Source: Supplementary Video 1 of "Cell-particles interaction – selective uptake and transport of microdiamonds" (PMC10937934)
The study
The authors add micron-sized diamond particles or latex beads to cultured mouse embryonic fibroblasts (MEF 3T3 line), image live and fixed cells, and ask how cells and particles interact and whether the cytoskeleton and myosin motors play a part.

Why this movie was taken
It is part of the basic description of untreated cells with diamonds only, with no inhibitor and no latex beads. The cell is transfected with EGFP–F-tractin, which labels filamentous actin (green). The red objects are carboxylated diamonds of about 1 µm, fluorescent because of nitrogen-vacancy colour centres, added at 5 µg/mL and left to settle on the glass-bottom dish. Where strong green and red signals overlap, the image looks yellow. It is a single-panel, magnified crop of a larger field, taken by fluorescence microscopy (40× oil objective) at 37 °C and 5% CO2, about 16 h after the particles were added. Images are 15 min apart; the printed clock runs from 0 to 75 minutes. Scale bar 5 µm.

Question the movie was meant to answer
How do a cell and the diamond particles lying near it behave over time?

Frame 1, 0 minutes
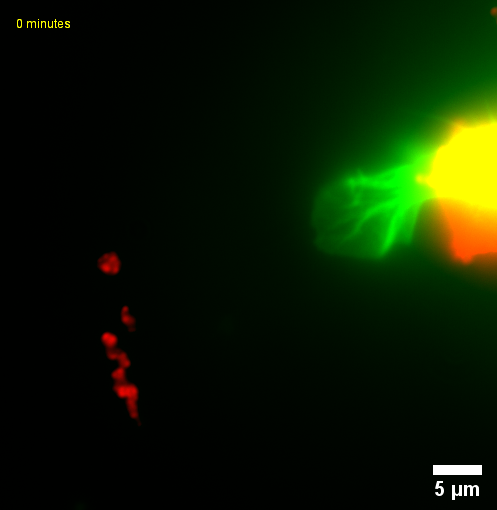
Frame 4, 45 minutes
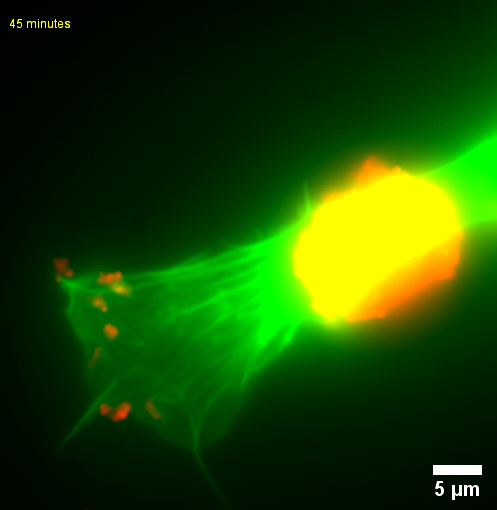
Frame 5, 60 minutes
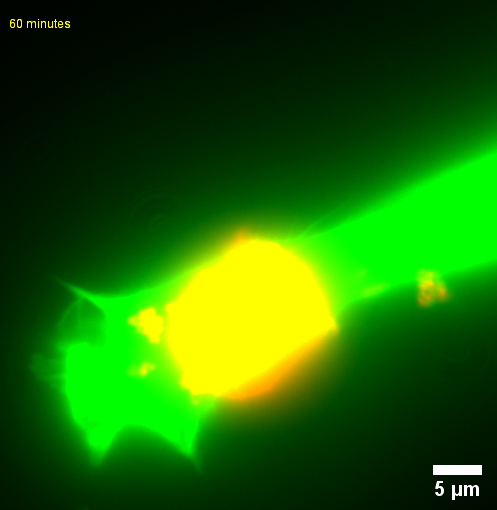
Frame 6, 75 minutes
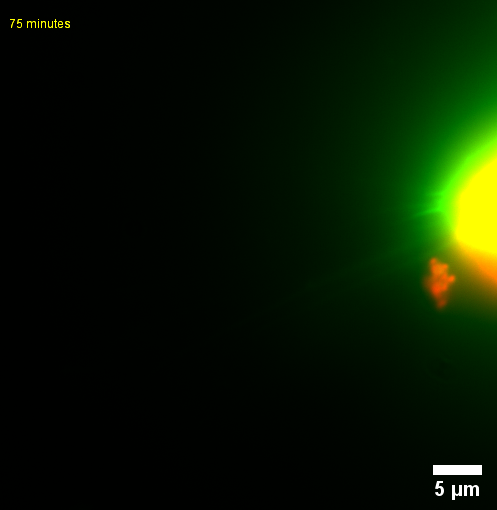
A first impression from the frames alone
Front release and recoil carries every newly met diamond away in one stroke. Seen: at 60 min the lamella is still spread, with diamond clumps between its front and the body. At 75 min the visible body edge is about 30 µm back, and the area once covered by the lamella holds no diamonds, including the outermost clump that sat at the lamella corner at 45 min. Established: fibroblasts usually retract abruptly at the tail, not the front. Inference: front release under tension could act as a bulk delivery stroke, in which a patch is covered, its particles become attached, and the whole patch is withdrawn. This would differ from carrying particles one by one on retrograde flow. It also implies that attachment formed within about 45 min of first contact was strong enough to survive recoil at 2 µm/min or more. Accidental front failure is an equally simple explanation.

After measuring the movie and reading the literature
Cell drew in its diamonds before pulling back
In one mouse fibroblast, newly met diamond particles had been drawn in from the cell's outer edge to within about 3 micrometres of its central diamond mass by 60 minutes, and the whole cell body then pulled back about 30 micrometres, so the pull-back moved particles that had mostly been collected already.

What could not be tested comes first. This is one cell and one retraction, sampled every 15 min, with the other end of the cell outside the crop and no bare-glass or low-light comparison. The cause of the retraction is open.

The retraction itself is real. Between 60 and 75 min the front withdraws about 37 µm and the perinuclear diamond mass about 30 µm. Background features stay within about 0.5 µm, and thin actin fibres mark the withdrawal path. The old patch then shows no red.

The proposed delivery stroke needs freshly covered diamonds to be out at the front when it lets go. They were not. At 45 min all 7 new clumps lie 19-24 µm from the mass; at 60 min, with the front still spread in about the same place, none of the 7 remains in the outer lamella. Three groups are visible: one nearly touching the mass, one in its glow, one 2-3 µm short of it. The mass had advanced about 13 µm to meet them. So the first reader's refuting condition is met to within about 3 µm.

One measurement favours the first reader in part. Two groups still lay inside the old footprint at 60 min, so the final clearing of the site did happen during the retraction. But the entire cell body left with them. The event therefore says nothing about how strong a fresh attachment is; the particles may already have been inside.

The reader's summary also lacks the 90-min frame, where a new lamella grows out on the same side. Fig. 1f shows a much larger lamella at the opposite end at the start, so I infer ordinary withdrawal of the smaller pole. Abrupt fibroblast retraction is established (PMC10881163).

In 0 of 5 other movies did I find a clearing collapse. Only Video 3 was measured throughout, with at most 6% area loss in 15 min; the others were sampled by eye. In Video 2 one diamond travels about 20 µm inward while its protrusion stays extended, so transport needs no collapse. Beads ride 3T3 actin flow faster than is needed here (PMC5299216), and moving cells clearing particles is an established assay (PMC2195451).

The paper reports uptake of these diamonds without mentioning the retraction. Fig. 1g panel 6 does not match the movie at 75 or 90 min (hand mapping). Supplementary Fig. 8 shows tails retracting with diamonds inside after inhibitor wash-out. What remains new is one incidental event of low interest.

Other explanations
1. Delivery stroke as proposed (recoil takes freshly covered clumps from the outer front): about 5%. 0 of 7 clumps were there at 60 min, which is the reader's own refuting condition, met to within about 3 µm. A weaker version, that the retraction finished clearing the footprint, is seen for at least two groups, but as part of whole-body withdrawal.
2. An earlier, unseen stroke between 45 and 60 min: about 10%. The front is at about the same place in both frames, but collapse and re-spread within 15 min cannot be excluded.
3. Light damage or accidental detachment as cause of the retraction: 10-15%, untested; the cell re-protrudes by 90 min.
4. Stage or crop shift: rejected.
5. Focus or display loss of diamonds at 75 min: unlikely; a sharp clump and dim fibres are visible.
6. Retraction triggered by particles: untested, no comparison cells.

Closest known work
Nearest opened: PMC10937934 (source): uptake of these same diamonds (Fig. 1g), and in Supplementary Fig. 8 retraction of cell tails with diamonds inside after wash-out. Differs: the retraction in Video 1 is not described.
PMC5299216 (opened, passages): beads on Swiss 3T3 lamellipodia carried inward at 46 nm/s on actin flow, little changed by blebbistatin. Differs: single beads, no retraction.
PMC10881163 (opened, passages): fibroblasts make transient protrusions and abrupt retractions of a narrow trailing edge. Differs: tail, no particles.
PMC2195451 (opened, passages): phagokinetic tracks, motile cells clear carboxylated latex beads; cites Albrecht-Buehler 1977 on 3T3 cells (not opened). Differs: whole tracks, not one stroke.
PMC5863766 (opened, passages): Dictyostelium can start moving by retracting one end. Differs in cell type and cue.
PMC4167701 (abstract in search only): cycles of lamellipodium advance and retraction in rat fibroblasts.
Left as new: only that one untreated cell made a 30 µm withdrawal soon after collection. Eight... searches run were seven, so absence of a delivery-stroke paper is weak evidence.

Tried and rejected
Stage drift. Repeated frames: frames 6 and 7 have a low mean difference, but lamella and clump differ. Diamonds still in the outer lamella at 60 min: none. Plain green threshold for the front: includes halo, replaced by high-pass. Clump near (435,285) as proof of carriage or of deposition: undecided. Automatic texture measure on the four transmitted-light movies: not validated against a visible collapse, so not used. Ring-A registration failed once the cell covered it.

